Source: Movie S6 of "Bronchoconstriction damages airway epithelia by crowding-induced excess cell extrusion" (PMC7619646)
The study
The authors treat living mouse lung slices with methacholine (MCH), a drug that makes airway smooth muscle contract and is used to test for asthma, and examine the epithelium lining the airways. Some mice are first immune-primed with an allergen such as house dust mite (HDM) to model asthma.

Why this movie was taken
It tests albuterol (ALB), a β2-agonist rescue drug used to relax airway smooth muscle. One medium-size airway in an ex vivo slice from a five-week HDM-primed mouse is filmed live in a single panel, apparently by transmitted light; no fluorescent marker is mentioned. It receives 500 mg/ml MCH for 15 min, then MCH plus 3.5 mM ALB for about another 15 min. The printed clock (min:sec) runs from 00:00, labelled "Addition of MCH", to 32:00; 65 frames, so roughly 30 s apart. Red arrowheads were added by the authors. The scale bar is probably 100 µm, as in the matching figure stills.

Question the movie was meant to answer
How do the airway and its epithelial lining behave during MCH and after albuterol is added?

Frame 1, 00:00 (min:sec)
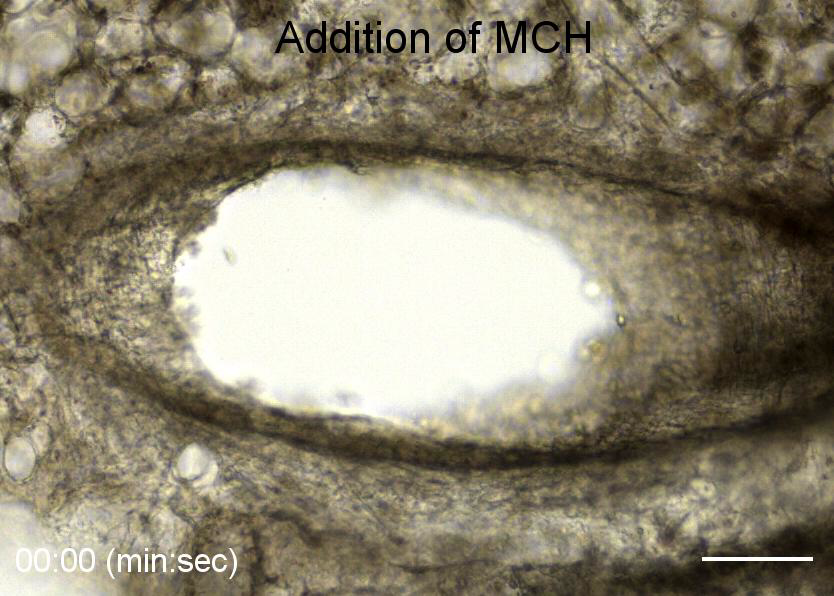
This bronchiole is at the start of its methacholine challenge and still wide open, with a clear oval lumen roughly 390 by 220 µm if the scale bar is 100 µm. An epithelium, in mouse airways mainly club and ciliated cells with some secretory cells, lines it as a continuous barrier. Smooth muscle wraps around that lining, and the surrounding alveoli, seen as rounded air spaces, tether the wall outward. Nothing is labelled, so the dark bands flanking the lumen are wall tissue that probably includes muscle, but the layers cannot be separated with confidence. The granular surface at both ends is probably epithelium seen obliquely as the airway slants through the slice.

Methacholine activates muscarinic M3 receptors, raising calcium and driving actomyosin shortening. Because the lining cannot shorten itself to match, it must fold and crowd as the muscle ring closes. Albuterol, through β2 receptors and cAMP, should later relax the muscle; the test is whether the epithelium recovers too.

For now the lining looks largely intact and unfolded. A few small tufts project from its edge and a few rounded bodies sit at the opposite end, possibly protruding or loosened cells, perhaps left by allergen inflammation or slicing. They are the baseline against which any later cell loss must be judged.

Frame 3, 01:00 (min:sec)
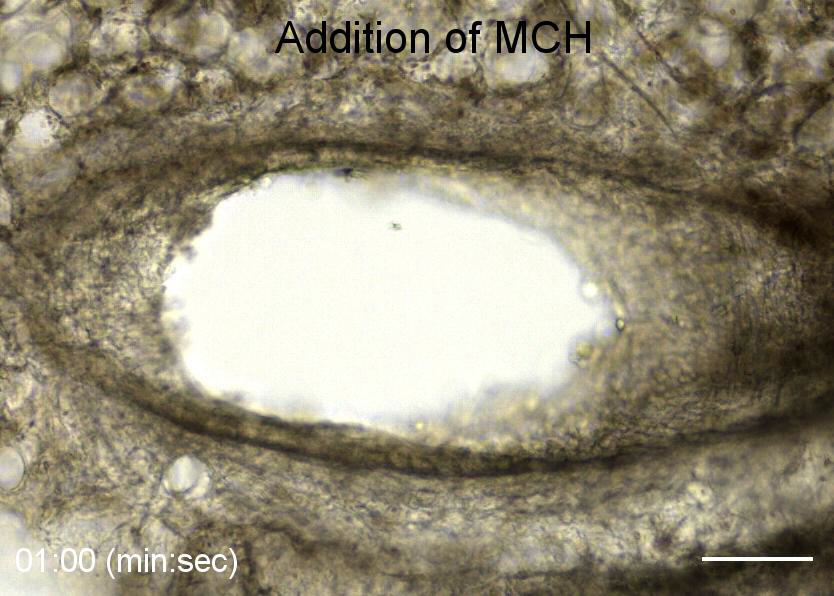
The airway has not yet begun to close: a minute into methacholine, the lumen is as wide as at the start or slightly wider, and the epithelium lies unfolded along it. The wall and a neighbouring alveolus on one side have moved outward together by roughly 10 µm, while the opposite wall barely moved. Muscle shortening should draw the wall inward, so this is more likely the slice settling or shifting in focus after the drug was added than active dilation.

In other lung slices, contraction often starts within a minute or so of agonist reaching the muscle. The delay here may reflect the time methacholine takes to penetrate the tissue and the load the muscle must overcome, including the pull of surrounding alveoli.

Most of the epithelial tufts and the rounded bodies at the far end persist, some blurred, so I see no clear new cell loss. A small speck in the lumen has a different position, and it could be loose material carried by fluid or cilia.

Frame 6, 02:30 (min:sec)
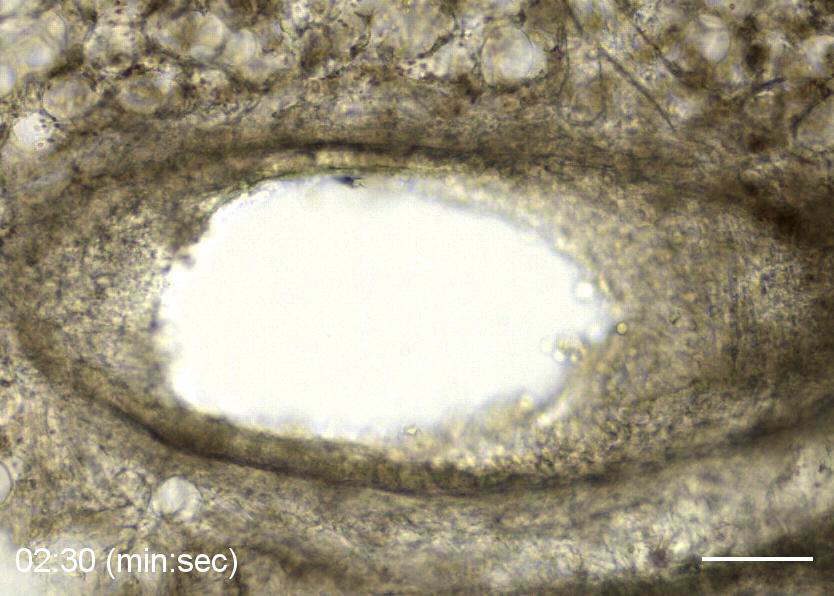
The airway is opening rather than closing two and a half minutes into methacholine. Its lumen is now about 15% larger in area than at the start: one long wall has moved outward by nearly 20 µm more, more slowly with time, one end of the lumen has retreated by about 8 µm, and the opposite wall has held its place. Muscle shortening would do the reverse. The alveolus beside the moving wall travelled with it, and the displacement fades across the slice toward the still side, so the tissue is being stretched or is settling unevenly rather than sliding as one block. Slice settling or a tilt remains likely. So concentrated a drug solution could also draw water from the tissue and make the parenchyma retract, pulling the wall open, but that is a guess. Muscle may already be building tension without shortening enough to close the ring.

The wall band on the moving side looks broader, with faint cross-striations that may be columnar epithelial cells side by side, though changing focus could account for this. The rounded bodies at the far end now stand out farther into the lumen. They may be bulging or loosely attached cells, but they remain at the edge, so I cannot call this extrusion. The lining is still unfolded.

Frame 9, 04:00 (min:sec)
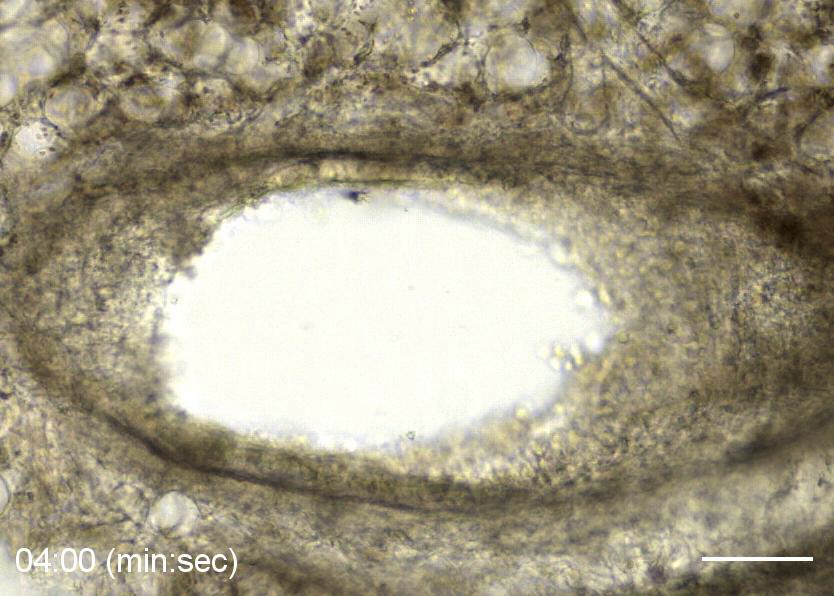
The airway is still wide open four minutes into methacholine, with no muscle shortening that I can detect. The wall nearest the band of rounded alveoli moved about 7 µm toward the lumen in the last 30 s, but its alveoli, the opposite wall and both ends of the airway moved the same way by 5–8 µm in that step. The slice therefore slid almost as a block, and this is not constriction. Just before it, the opposite wall had crept outward another 6–7 µm with its alveolus, while the nearer wall had edged inward by only 2–3 µm.

The early opening is fading: the lumen's area has grown by only about 1% since 02:30. Rising muscle tension might now be balancing the outward pull of the tissue, but a slice that has simply finished settling would look the same.

The lining remains unfolded, as expected when its perimeter has not shrunk. The rounded bodies at the far end are still attached and stand out as a small cluster. More specks have appeared in the lumen, only a few micrometres across: too small for whole epithelial cells, so more probably debris or mucus fragments than extruded cells.

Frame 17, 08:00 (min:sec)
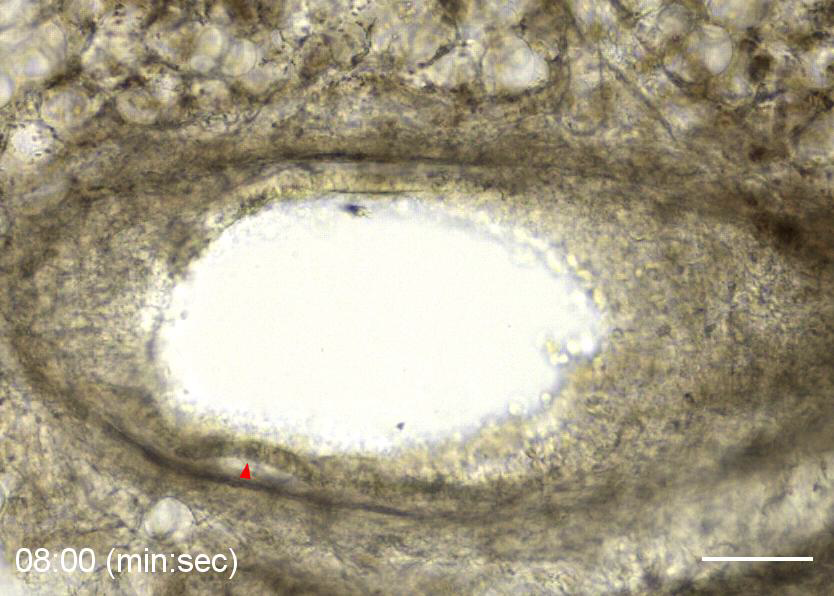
The epithelium is separating from the airway wall although the ring has not closed at all. Beneath the authors' arrowhead, a faint gap visible by 05:00 and marked at 05:30 widens progressively into a clear, lens-shaped space about 100 µm long and up to 15 µm deep by 08:00. The lining arches over it as a continuous strip. Its side-by-side divisions support the earlier reading of columnar epithelial cells, so this is a sheet lifting together, not single cells leaving.

Half of the gap comes from the lining moving inward about 6 µm and half from the wall behind it moving outward about 5 µm. Across the airway, the lining moved inward by 8–12 µm while its dark outer wall moved only 2–3 µm, and a faint pale strip has opened between them, so separation is probably starting there too. The outer walls are 2–3 µm farther apart than at 04:00.

Buckling under muscle shortening is therefore hard to support here, since neither the ring's width nor the wall's length in this plane has measurably shortened. Muscle tension without shortening, shortening at another depth, fluid entering beneath the lining, osmotic stress from the very concentrated drug, or outward traction on the wall could each contribute, and allergen inflammation may have weakened the attachment. This movie cannot separate these causes.

More rounded bodies are visible along the far end, but sharper focus could reveal them as readily as new bulging. I see no clear cell extrusion yet.

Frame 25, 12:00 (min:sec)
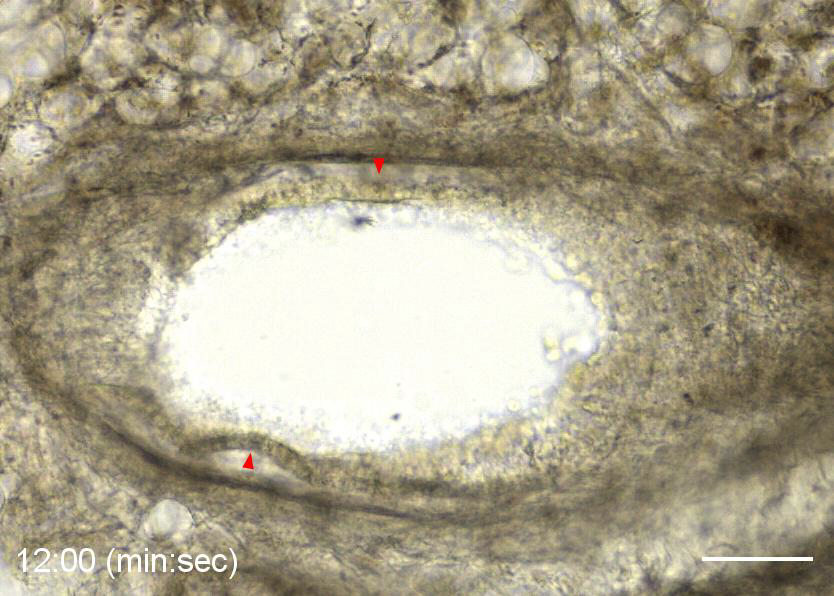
The epithelium is now lifting on both long walls, still under methacholine alone. The first blister has deepened gradually to about 25 µm as its intact, columnar-looking strip arched 6–7 µm farther into the lumen, while the muscle-containing wall beneath moved only about 1 µm. Across the airway, the pale strip beneath the lining has become a long, shallow space under a new arrowhead, placed at 09:30. The lining there moved inward by about 5–9 µm, carrying a tuft with it, while the dark outer wall moved 1 µm or less.

A second site makes one local slicing flaw less likely. With the outer ring stationary, nearly all the inward motion is separation rather than constriction. Compression of the lining remains possible if muscle is pulling at another depth or along the airway, but fluid entering behind the lining, osmotic stress and weakened adhesion are at least as plausible.

The lumen has lost only 2–3% of its area, and it remains larger than at the start. The rounded bodies remain attached, so I see no clear extrusion.

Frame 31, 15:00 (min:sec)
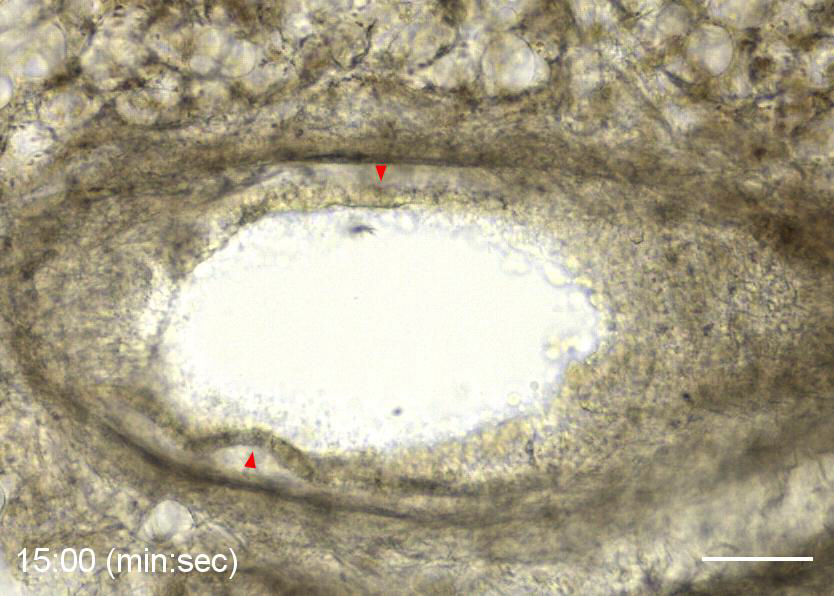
The epithelium keeps peeling from both long walls as the methacholine-only phase ends. Beneath the lining on the side with the tuft, the space has deepened gradually to about 20 µm. The lining and tuft moved inward by about 3–7 µm, while the dark outer wall moved less than 1 µm. On the opposite wall the first blister has arched about 4 µm farther, and a pale crescent is emerging beside it, toward the nearer end of the airway, suggesting that the separation is spreading along the wall.

This slow, steady advance over a stationary wall fits fluid entering the space, or a lining that has gained slack, with each freed stretch leaving its neighbours easier to lift. Compression by muscle acting outside this plane could produce the same motion. The lumen has lost another 2% of its area, because the lining moved and not because the muscle ring closed.

The strips remain continuous and the rounded bodies attached, so I see no clear extrusion. Albuterol therefore meets an airway that is not visibly constricted but is already delaminating. Relaxing the muscle could relieve tension, but would not by itself restore adhesion.

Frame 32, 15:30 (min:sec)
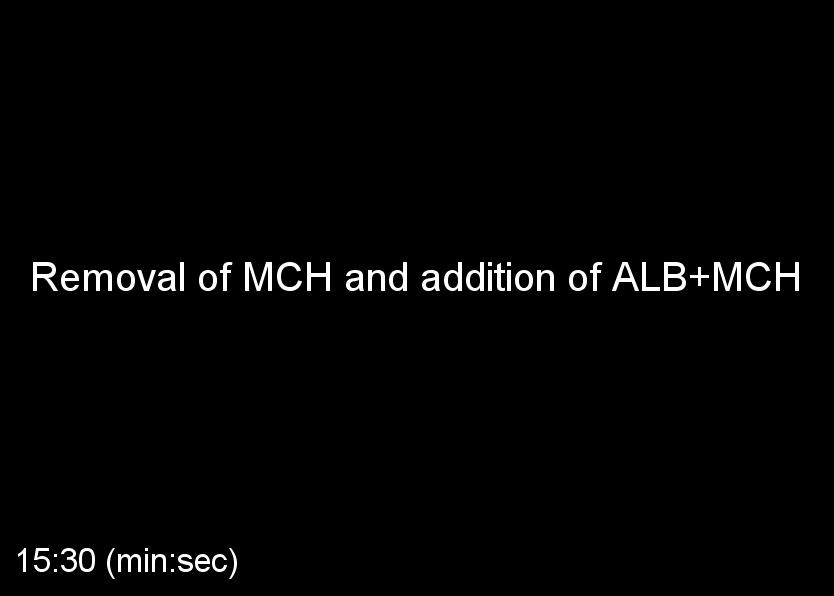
The airway is hidden while the bath is exchanged, so nothing can be said about the tissue in this half minute. The last view, at 15:00, remains the baseline: a wide-open lumen with the lining lifted but continuous on both long walls.

The muscle now meets albuterol with methacholine still present, so any relaxation must come from β2 signalling opposing continued M3 drive, not from washout of the constrictor. In airway muscle generally, cAMP and protein kinase A lower calcium signalling and the contractile machinery's sensitivity to calcium, and β-agonist relaxation is weaker against muscarinic contraction than against most other stimuli [PMC8873149]. Because this ring has not measurably shortened, it has no visible constriction to reverse. The more telling readout will be whether the separated epithelium settles back, stays lifted or peels farther.

Exchanging the fluid can itself shift the slice, flush loose material or tug on lifted epithelium, so an abrupt difference when the tissue reappears should not be credited to albuterol alone.

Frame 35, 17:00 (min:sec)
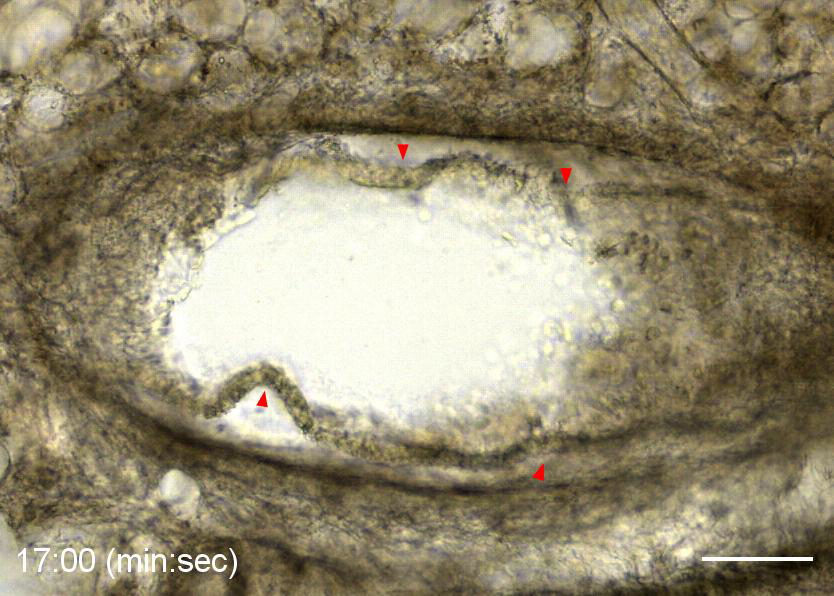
The epithelium has peeled farther from the wall and buckled more sharply than before the exchange, with no sign of settling back. On one long wall a continuous strip now forms a steep arch over a space roughly 50 µm deep, about twice the depth at 15:00. On the opposite wall, beside the rounded alveoli, the lining hangs as a wavy sheet over a space up to about 30 µm deep, and the authors now mark further sites nearer one end on both walls.

The waviness shows a sheet with more length than its current path needs. Continued muscarinic drive could contribute, but no image exists between 15:00 and 17:00, the slice has moved by about 25 µm and the focus differs, so flow or osmotic change during the exchange may have lifted the sheet, and part of the jump may come from viewing a slightly different depth. Albuterol has had under two minutes to penetrate; even full relaxation would leave failed adhesion unrepaired.

The outer walls are as far apart as at 15:00, so the ring neither closed nor opened across the exchange. Rounded bodies still cluster along the far end's lining; I cannot confirm that any are being extruded.

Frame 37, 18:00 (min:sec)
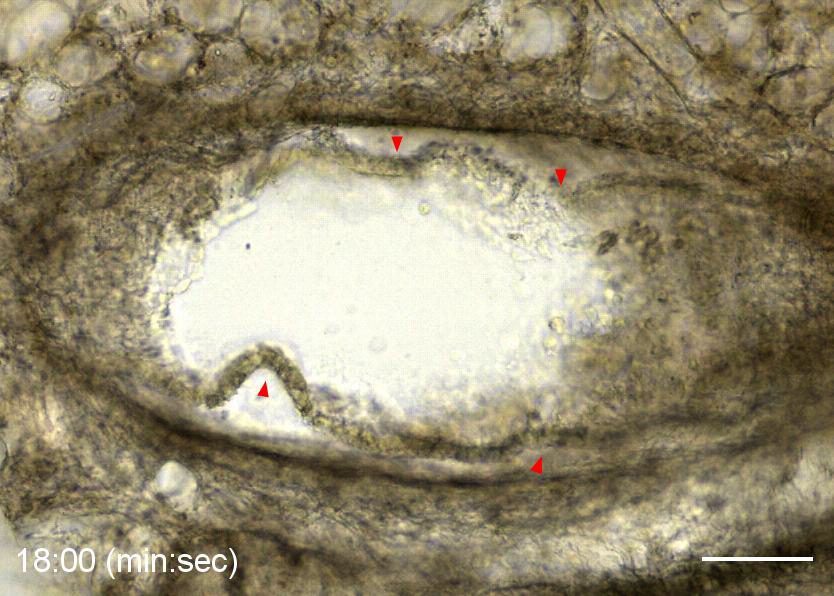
The epithelium keeps lifting in albuterol, but more modestly than its movement first suggests. The steep arch rose about 16 µm, yet both airway walls and the neighbouring alveoli moved roughly 7 µm the same way, so the slice shifted and the space beneath the arch deepened only from about 50 to 55–60 µm. Its feet stay about as far apart while the strip steepens, so extra length may be peeling in from the sides, or fluid may be pushing the sheet up. On the opposite wall, the existing fold mostly moves with the wall, but toward that wall's second arrowhead, nearer the far end, the lining moved inward about 5 µm while its wall went 7 µm the other way. Separation is therefore spreading there.

The distance between the outer walls is nearly unchanged, so no relaxation is evident yet and the lifted sheet has not reattached.

A rounded, cell-sized body now sits clear of the lining near the former tuft, and fainter ones appear in the lumen. They may be shed cells, but mucus or debris at another depth would look similar.

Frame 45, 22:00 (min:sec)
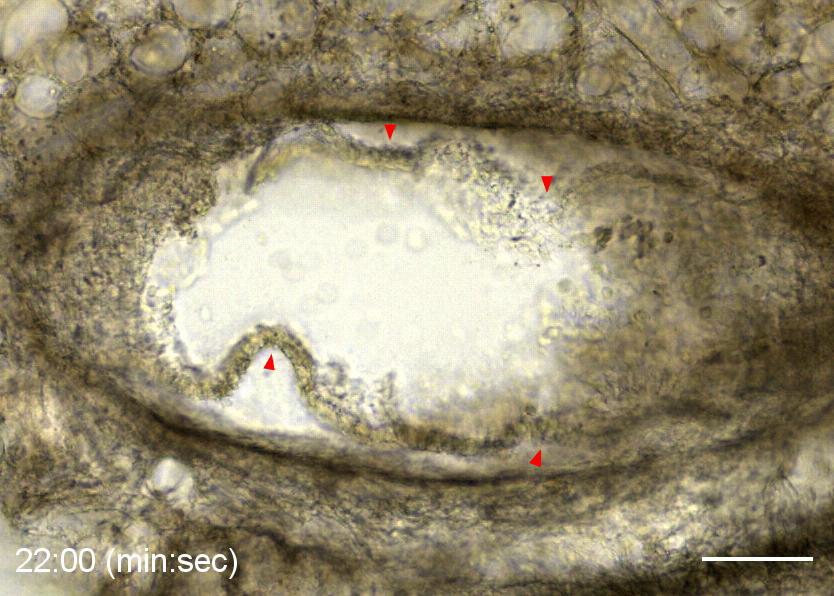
The epithelium is still lifting about six minutes into albuterol, though the arch is already slowing. It rose by about 20 µm, two-thirds of that in the first two minutes of this interval; the wall beneath moved only about 3 µm the same way, so the space has deepened to roughly 75 µm. Its limbs rise too and run smoothly into the lining beside them, suggesting newly freed tissue is feeding the fold, although fluid entering from below could also push it. Across the lumen, the existing fold mostly moved with its wall, so its space barely changed, but the lining near the second arrowhead on that wall peeled inward by roughly 10 µm relative to its wall.

The outer walls remain almost equally far apart. Relaxation is therefore undetectable, in a ring that had no visible shortening to reverse, while separation continues.

Clumps of rounded, cell-sized bodies now stand out along the lining beside the arch, and the lining near the second arrowhead looks more granular. Epithelial cells may be loosening there, though a focus shift contributes. The rounded body near the former tuft apparently drifted away and blurred, and more faint round bodies fill the lumen. This strengthens the case for shed cells, but I did not see any leave the sheet.

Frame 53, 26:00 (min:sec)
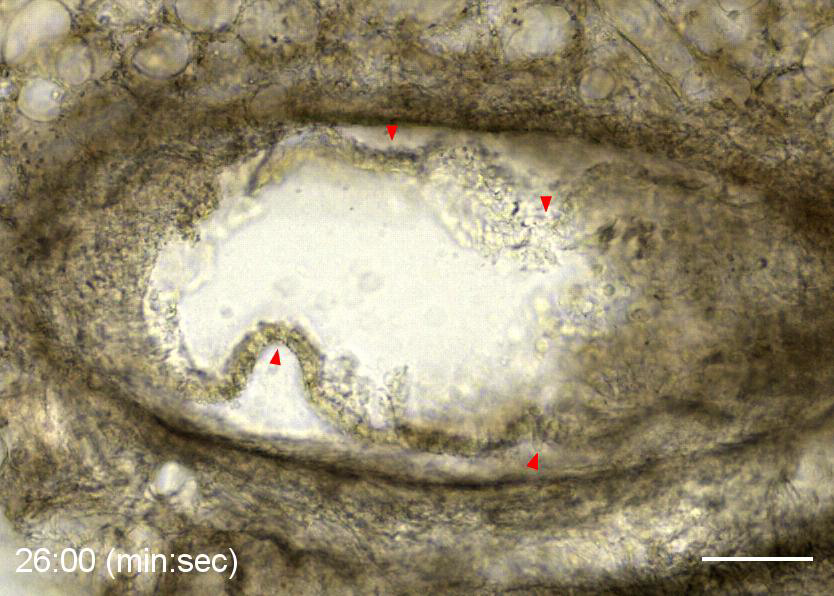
The epithelium is still peeling away from the wall about ten minutes into albuterol, though the arch now lifts more slowly. Its crest moved about 5 µm into the lumen while the wall beneath drifted a similar distance the other way, so the space deepened only to roughly 80–85 µm and the limbs steepened. That opposing motion rules out drift alone. The slowing may mean that compression is easing, or that little slack remains to feed the fold.

Near the second arrowhead, the granular lining moved inward perhaps 5 µm farther than its wall and looks looser, with pale gaps, so separation probably continues there too. Both outer walls shifted together, leaving the ring's width essentially unchanged. I therefore see neither measurable relaxation nor reattachment.

Rounded bodies beside the arch stand slightly prouder but remain clustered on the lining. One loose, roughly cell-sized body drifts slowly through the lumen; it was already free at 22:00, so its origin is unknown.

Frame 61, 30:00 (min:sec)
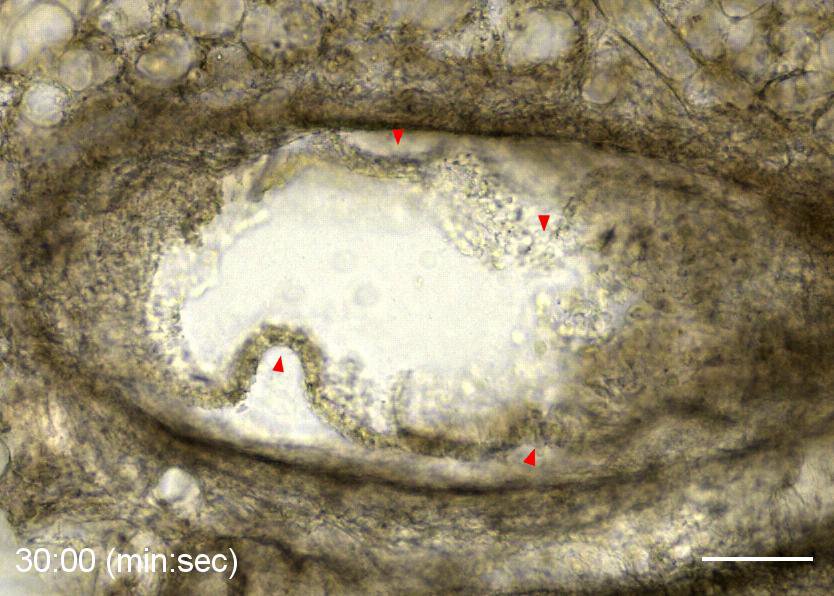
The lifted epithelium has nearly stopped rising at its steepest fold, yet about 14 minutes into albuterol it shows no sign of settling back. The arch, the outer walls and neighbouring alveoli all shifted about 4–5 µm in the same direction, so the space beneath the arch stays roughly 80–85 µm deep. The gain since 26:00 is no more than a couple of micrometres. Small ragged tags now hang under one foot of the arch, perhaps where its attachment is tearing.

On the opposite wall, the lining near the second arrowhead has become a looser array of discrete rounded cells and has sagged inward slightly more than its wall. Similar rounded cells stand out in a patch toward the nearby end, so the sheet may be losing cohesion there, though refocusing contributes.

The ring's width is unchanged. The plateau could mean less compression or exhausted slack, and cannot be credited to relaxation. Round bodies still drift in the lumen, but I saw none leave the lining.

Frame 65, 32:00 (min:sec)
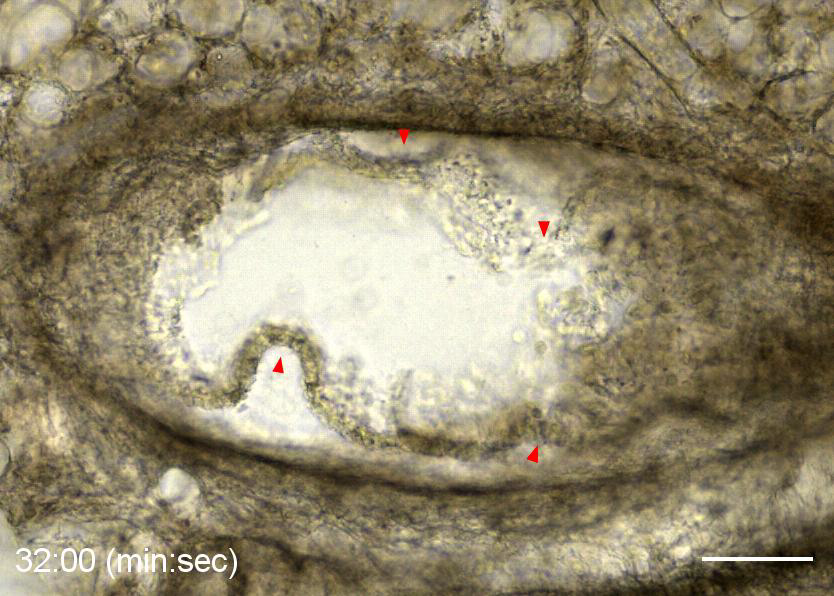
The epithelium has almost stopped moving but remains detached as the recording ends, about 16 minutes into albuterol. The arch keeps its height, width and shape over a space still roughly 80–85 µm deep, and the opposite fold also stays lifted. Only the loose, granular lining near the second arrowhead still creeps inward, by about 1 µm in two minutes while its wall stays still, and it shows no sign of closing up. The plateau begun by 30:00 therefore holds, though easing tension, balanced fluid pressure and exhausted slack remain indistinguishable.

The ring's width is unchanged too. Having shown no measurable constriction, this airway cannot show how well albuterol relaxed its muscle. It does show that peeling continued after albuterol arrived and did not reverse. Lower muscle tone would not by itself rebuild the lining's adhesion, and such repair probably takes far longer than this.

One free body drifted about 25–30 µm through the lumen, changing from a pale ring to a small dark speck as its focus changed, so apparent size is a weak guide to whether such bodies are shed cells. I saw none leave the lining.

